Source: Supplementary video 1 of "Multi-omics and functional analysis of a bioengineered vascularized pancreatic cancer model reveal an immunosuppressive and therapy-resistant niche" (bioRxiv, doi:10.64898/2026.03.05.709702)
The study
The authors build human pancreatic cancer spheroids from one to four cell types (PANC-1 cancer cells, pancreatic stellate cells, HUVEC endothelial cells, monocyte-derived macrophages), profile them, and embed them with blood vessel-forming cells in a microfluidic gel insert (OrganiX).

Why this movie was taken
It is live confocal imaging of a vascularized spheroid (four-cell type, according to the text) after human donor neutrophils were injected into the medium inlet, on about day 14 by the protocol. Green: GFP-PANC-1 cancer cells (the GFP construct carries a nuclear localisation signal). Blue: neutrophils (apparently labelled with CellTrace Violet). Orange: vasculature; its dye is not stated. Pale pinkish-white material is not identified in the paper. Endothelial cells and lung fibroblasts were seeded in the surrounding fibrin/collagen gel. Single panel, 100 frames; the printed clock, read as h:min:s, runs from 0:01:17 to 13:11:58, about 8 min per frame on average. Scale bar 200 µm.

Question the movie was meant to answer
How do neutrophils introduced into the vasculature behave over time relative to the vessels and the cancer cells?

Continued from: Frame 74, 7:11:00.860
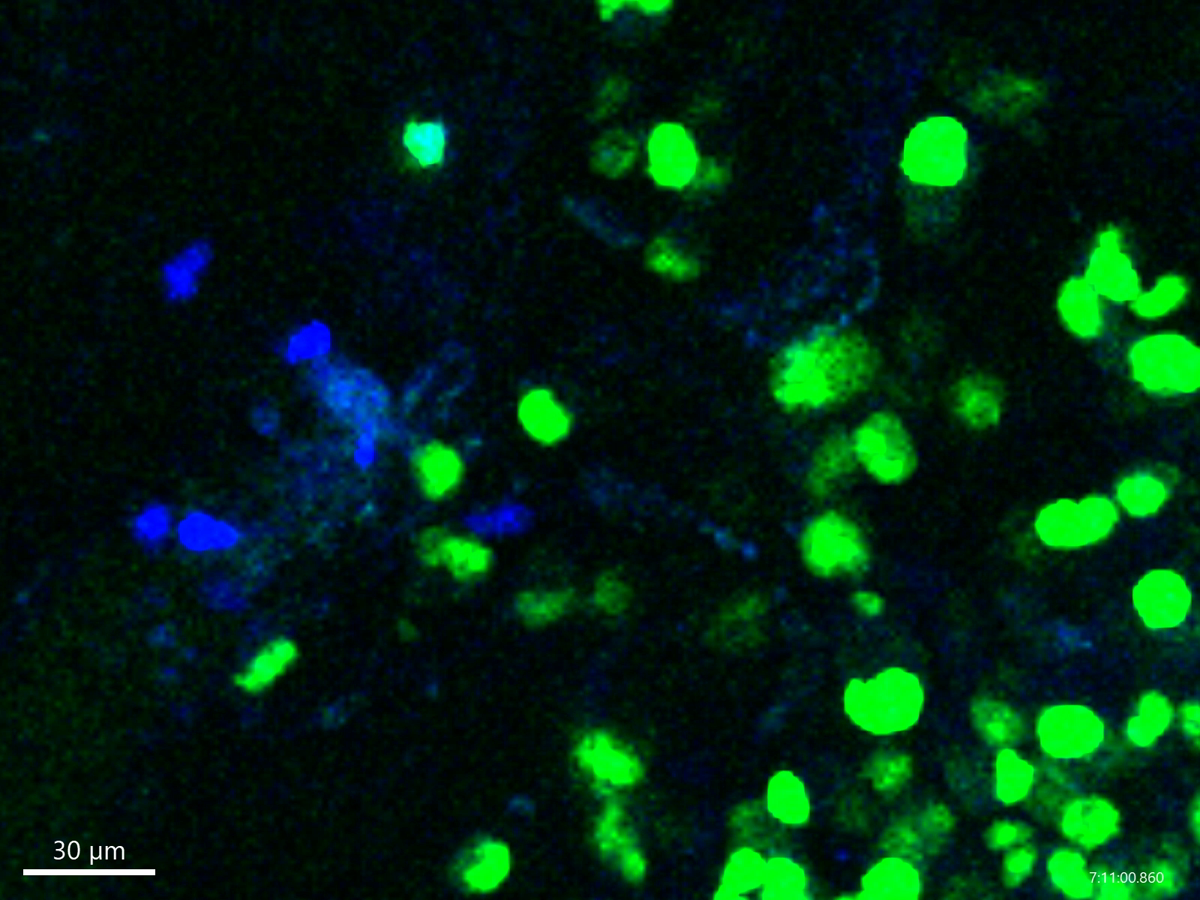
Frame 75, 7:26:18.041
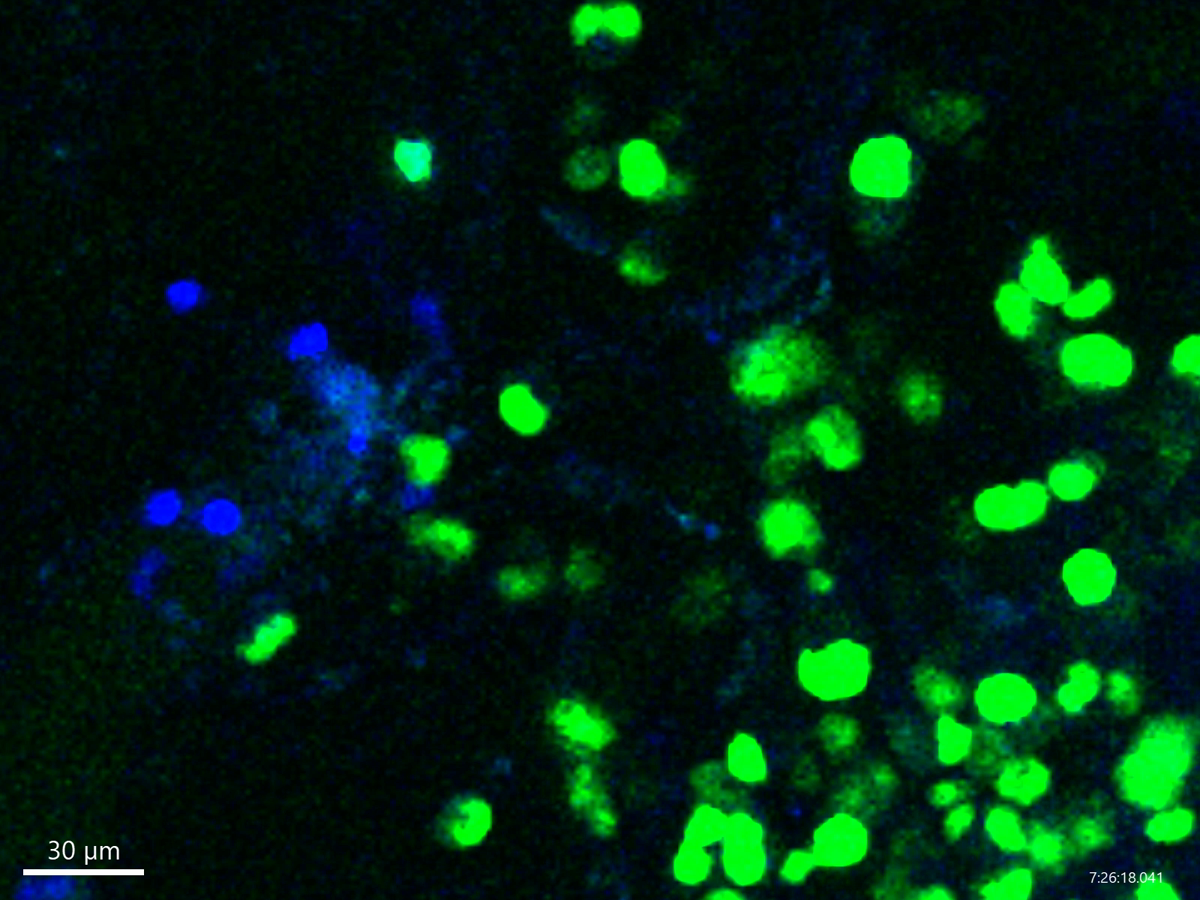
A neutrophil probably continues to withdraw toward the vessel instead of pressing on into the tumour. The cell at the vessel-side end of the granular track, if it is the same one, moves another 16 µm or so, again to the vessel side but turned by roughly 60° from its last step. It now appears as a small, dim patch between two outlying cancer nuclei, perhaps squeezing past their cell bodies or leaving the imaged depth. Two steps that share only a general heading allow a directed return but fit wandering search as well.

A dim, elongated neutrophil also appears about 30 µm from the held one, on the tumour-facing side of the pale material. It may have crawled out or risen into focus. The cell on the far side shifts only about 5 µm and rounds up, and one of the pair further back also rounds, suggesting a pause.

Two neutrophils stay fixed at the pale material. The double-labelled cell holds still and its bluish overlap weakens, so the earlier increase was not steady. No discrete neutrophil lies among the denser nuclei.

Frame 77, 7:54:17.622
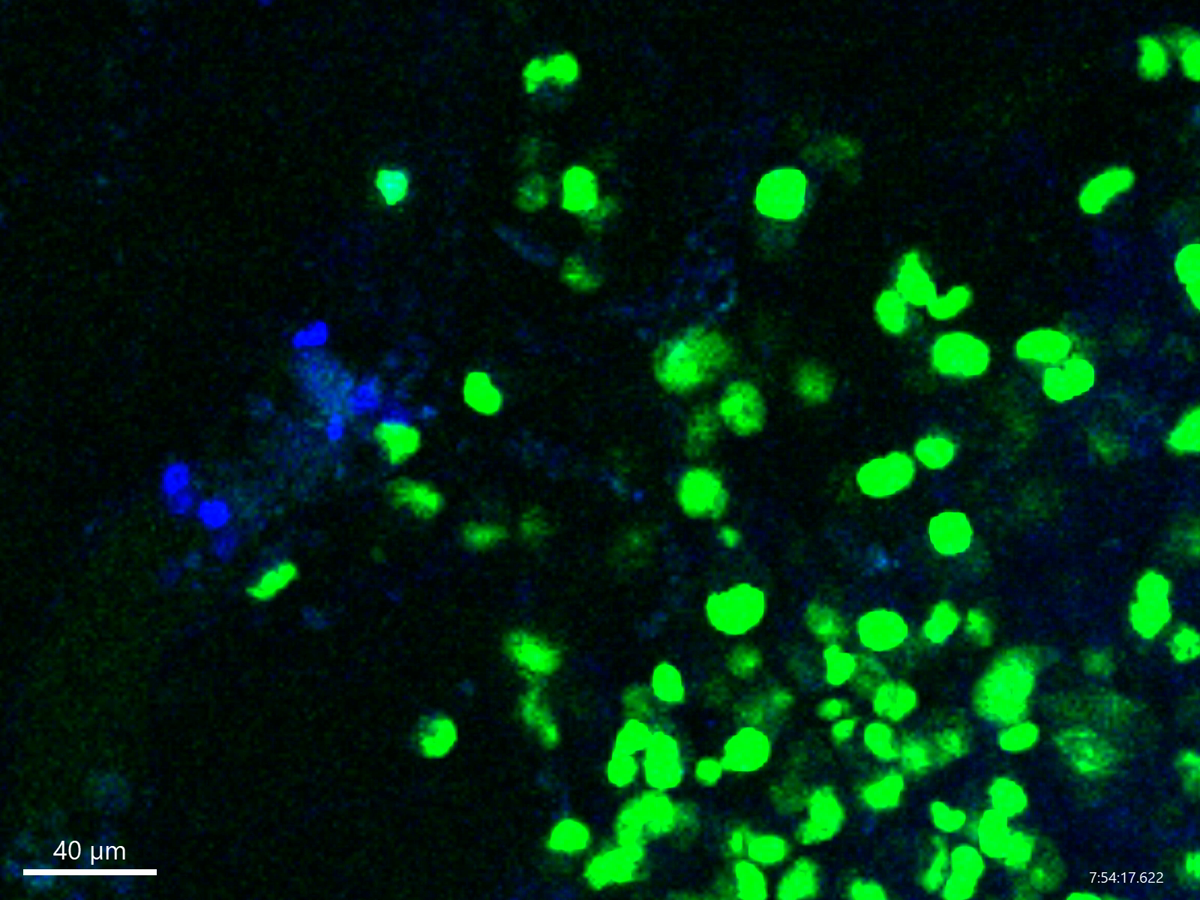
Neutrophils keep gathering at the pale material by the vessel's end rather than spreading into the tumour. The one between the two outlying cancer nuclei is lost by 7:40. At 7:54 a dim signal lies on the opposite side of the nearer nucleus, about 17 µm away, and a compact neutrophil sits in the material beside it. The first could be the same cell continuing its return, but the gap leaves that uncertain. The two held neutrophils stay within a few micrometres of their places, the smaller appearing enlarged only at 7:40, so adhesion or trapping remains likely while others come and go.

The far-side neutrophil has left its place by 7:40, when one lies roughly 105 µm from the held cell, away from the vessel. A single cell would need about 5 µm/min, plausible crawling, but it too is gone by 7:54. Within the vessel, an elongated neutrophil is seen only at 7:40, as others regroup over 10–15 µm.

The double-labelled cell and other cancer nuclei hold still, and the wider view shows no discrete neutrophils among the dense nuclei.

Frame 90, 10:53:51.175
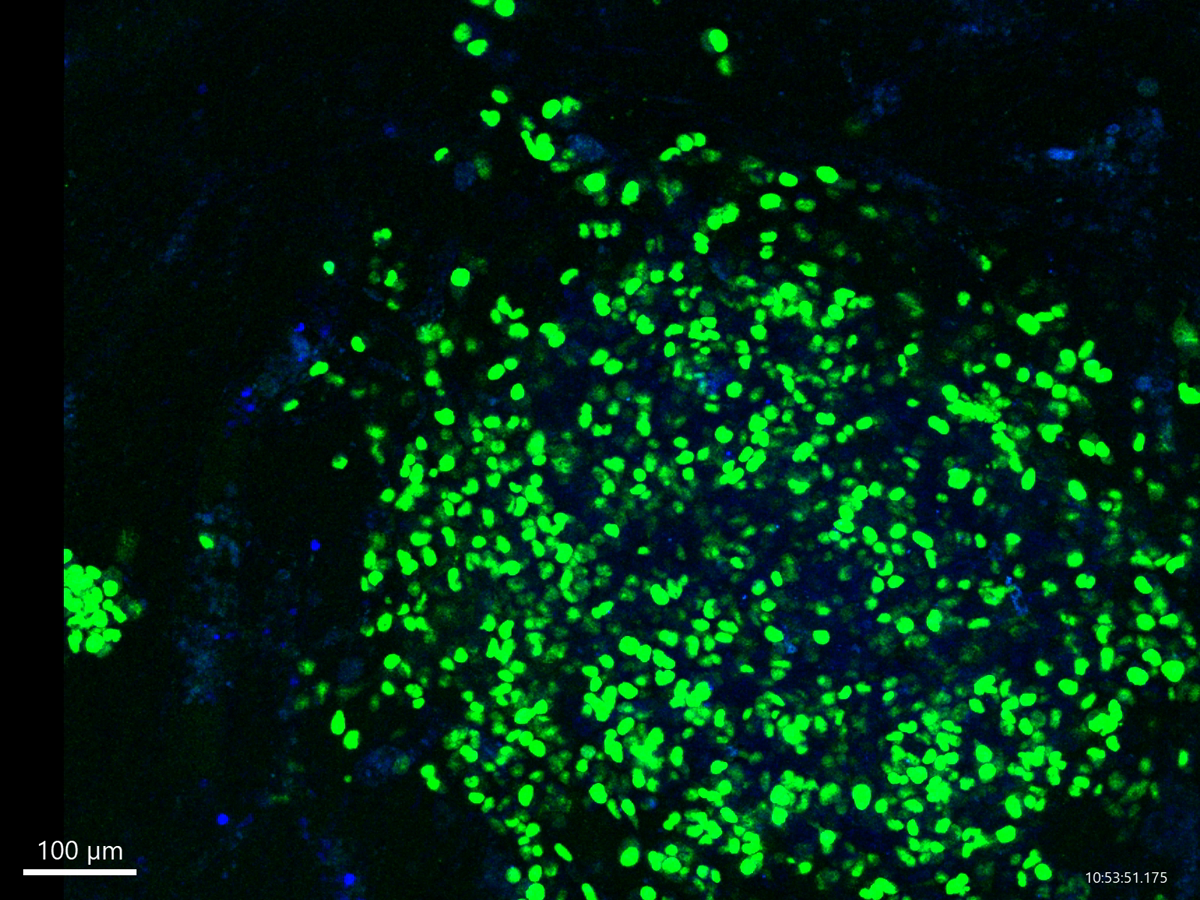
Neutrophils now look fewer and smaller, with no late surge into the tumour. The straight part of the curved vessel and the column beside it hold clearly fewer discrete neutrophils than at the start, but the bend near the vessel's end still keeps about five to seven compact ones for much of this period. The neutrophil held at the vessel's end shrinks from roughly 10 µm across earlier to about 7 µm. Such shrinkage and compaction fit ageing or dying neutrophils, although dye loss or a changed depth could contribute.

One neutrophil lies about 20 µm from the double-labelled cancer cell at 8:08 and has left by 8:35. A rounded one between vessel and tumour stays in one neighbourhood from 8:08 to 10:53, shifting by 8–17 µm between early images, missing at 9:44, then nearly still. That fits a cell confined or slowing down better than one dead from the outset.

No discrete neutrophil is seen in the core. A compact spot roughly 5 µm wide, some 300 µm inside, has been in the same place since 0:01, when it gave signal in several channels, so it is debris or a fixed structure rather than an entrant.

The cancer nuclei broadly keep their arrangement, with no visible tumour loss.

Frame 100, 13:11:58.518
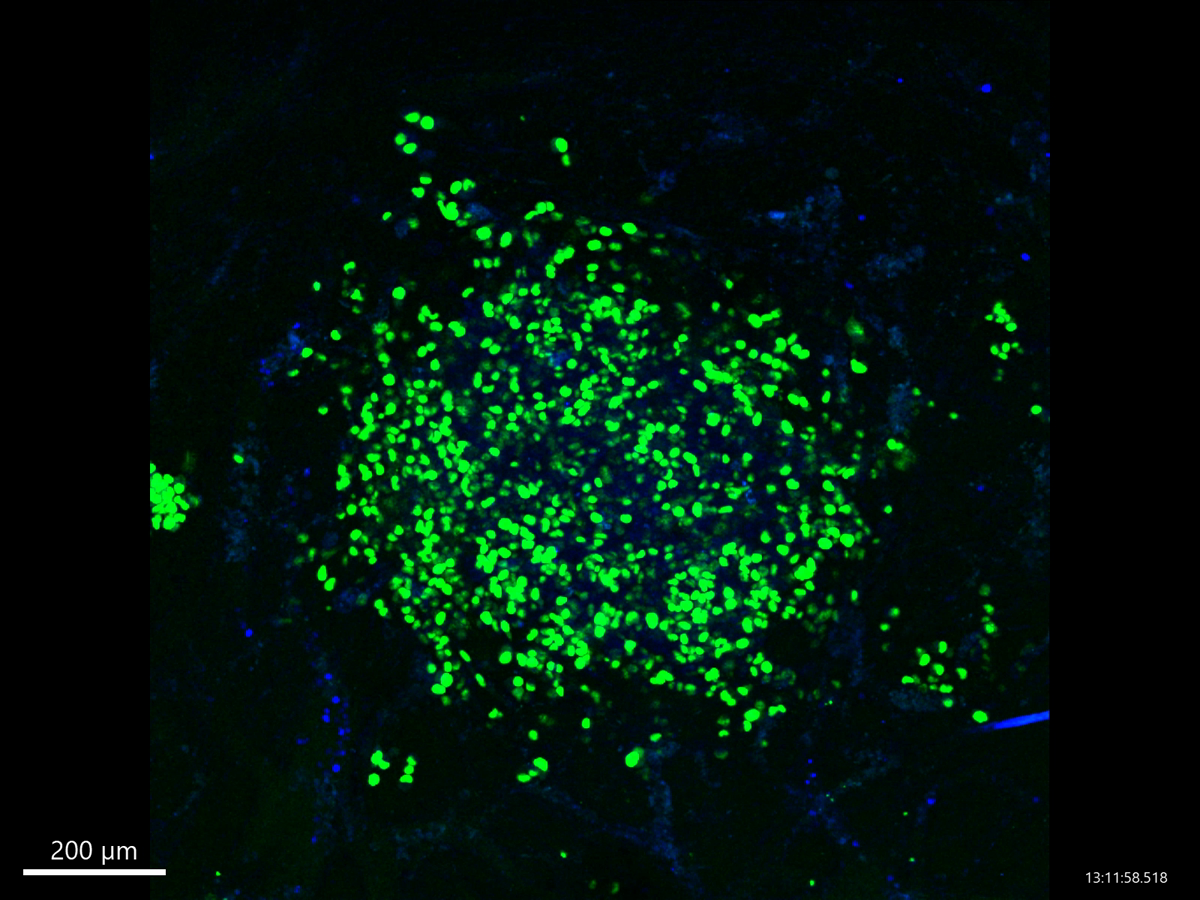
The neutrophils end the recording mostly outside the tumour, with no mass entry over these last two hours. As the view widens, it reveals a band of compact, rounded neutrophils, several abreast in places and roughly 200 µm long, within the outline of the wide trunk and toward its tumour-facing side. A few hold their places while most shift by small distances, and a neighbour beside the trunk stays within a few micrometres. Such persistence fits adhesion to the vessel wall or retention in a poorly flowing lumen; without the vessel signal or a depth view, luminal position cannot be shown. My description of neutrophils as fewer partly reflected the narrower view, yet across the same area as at 0:01 the discrete signals still number less than half as many.

Some still appear mobile: isolated neutrophils on the far side of the spheroid change position or appear between time points, and the rounded cell between vessel and tumour is lost after 11:35 and replaced by fainter signals nearby. The straight object at the edge, present since the start, is about 100 µm long, far too long for a neutrophil, and is probably a fibre.

The core holds only diffuse haze and its long-standing fixed spot. Bright cancer nuclei are about as numerous as at 0:01 and outlying clusters persist, so no widespread killing is visible by 13 hours.

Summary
In this tumour model, donor neutrophils enter through engineered vessels and settle mainly outside a cancer spheroid. At 0:01 they already cluster in or along the flanking vessels. Up to 1:11, those in the curved vessel hold nearby positions but make short, unequal moves, fitting adhesion and crawling better than free flow.

Excursions start early. From 0:04 a neutrophil patrols a granular branch at the tumour border, and between 0:18 and 0:38 neutrophils touch a double-labelled cancer cell just past the vessel's end. Similar visits recur at 2:20, 2:35 and 5:54. From 4:07 to 5:39 neutrophil signal adjoins the double-labelled cell while it zigzags away. None is seen entering the denser nuclei.

By 13:11 visible neutrophils are less than half as many, and many are compact and rounded, including a band within the wide trunk. Cancer nuclei broadly keep their arrangement, and the number of bright ones hardly changes.

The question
The movie answers this partly. Neutrophils stay mainly around the vessels, rearrange locally, and send individuals on brief excursions to the tumour border, without mass entry. The frames at 0:01 and 13:11 show the overall distribution; 0:21–1:11 show movement in the vessel; 0:18–0:38, 2:35, 4:07 and 5:54 show the excursions.

Wall crossing is probable but unproven. The best candidate is a neutrophil at the vessel's edge at 0:18 and one just outside it at 0:21. The vessel signal is missing from 1:19 onward, there is no depth view, and updates roughly 15 minutes apart prevent secure tracking. Neutrophil–cancer cell contact is likely, but killing is not shown. In another gel model, PANC-1 spheroids drew over 80% of neutrophil-like cells toward them, against about half toward empty gel [PMC11187156]; without a tumour-free control, such attraction cannot be judged here.

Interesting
1. The double-labelled cancer cell travels nearly 80 µm, about 40 µm net, between 4:07 and 5:24, while its neighbours hold still and a neutrophil signal stays at its edge. The movement and the association are fairly certain; the cause is a guess. It may be a dying cell dragged or carried by a neutrophil. Fast three-dimensional imaging with death and membrane dyes, with and without neutrophils, would test this.

2. Vessel signal fades near the spheroid, where granular material forms branch-like tracks that neutrophils revisit. These could be regressed or blocked vessels. The pattern is clear; regression is a guess. Collagen IV and CD31 staining, a death marker and bead perfusion, compared with tumour-free gels, would separate these possibilities.

3. Visible neutrophils decline between 0:01 and 13:11, and one that stays at the vessel's end shrinks from about 10 to 7 µm across between roughly 7 and 10 hours. They may die, leave, lose dye or be engulfed by the spheroid's macrophages. I am fairly sure of the fall in visible cells, but not of true loss. Full-depth counts, outlet collection, an apoptosis reporter and labelled macrophages would distinguish them.

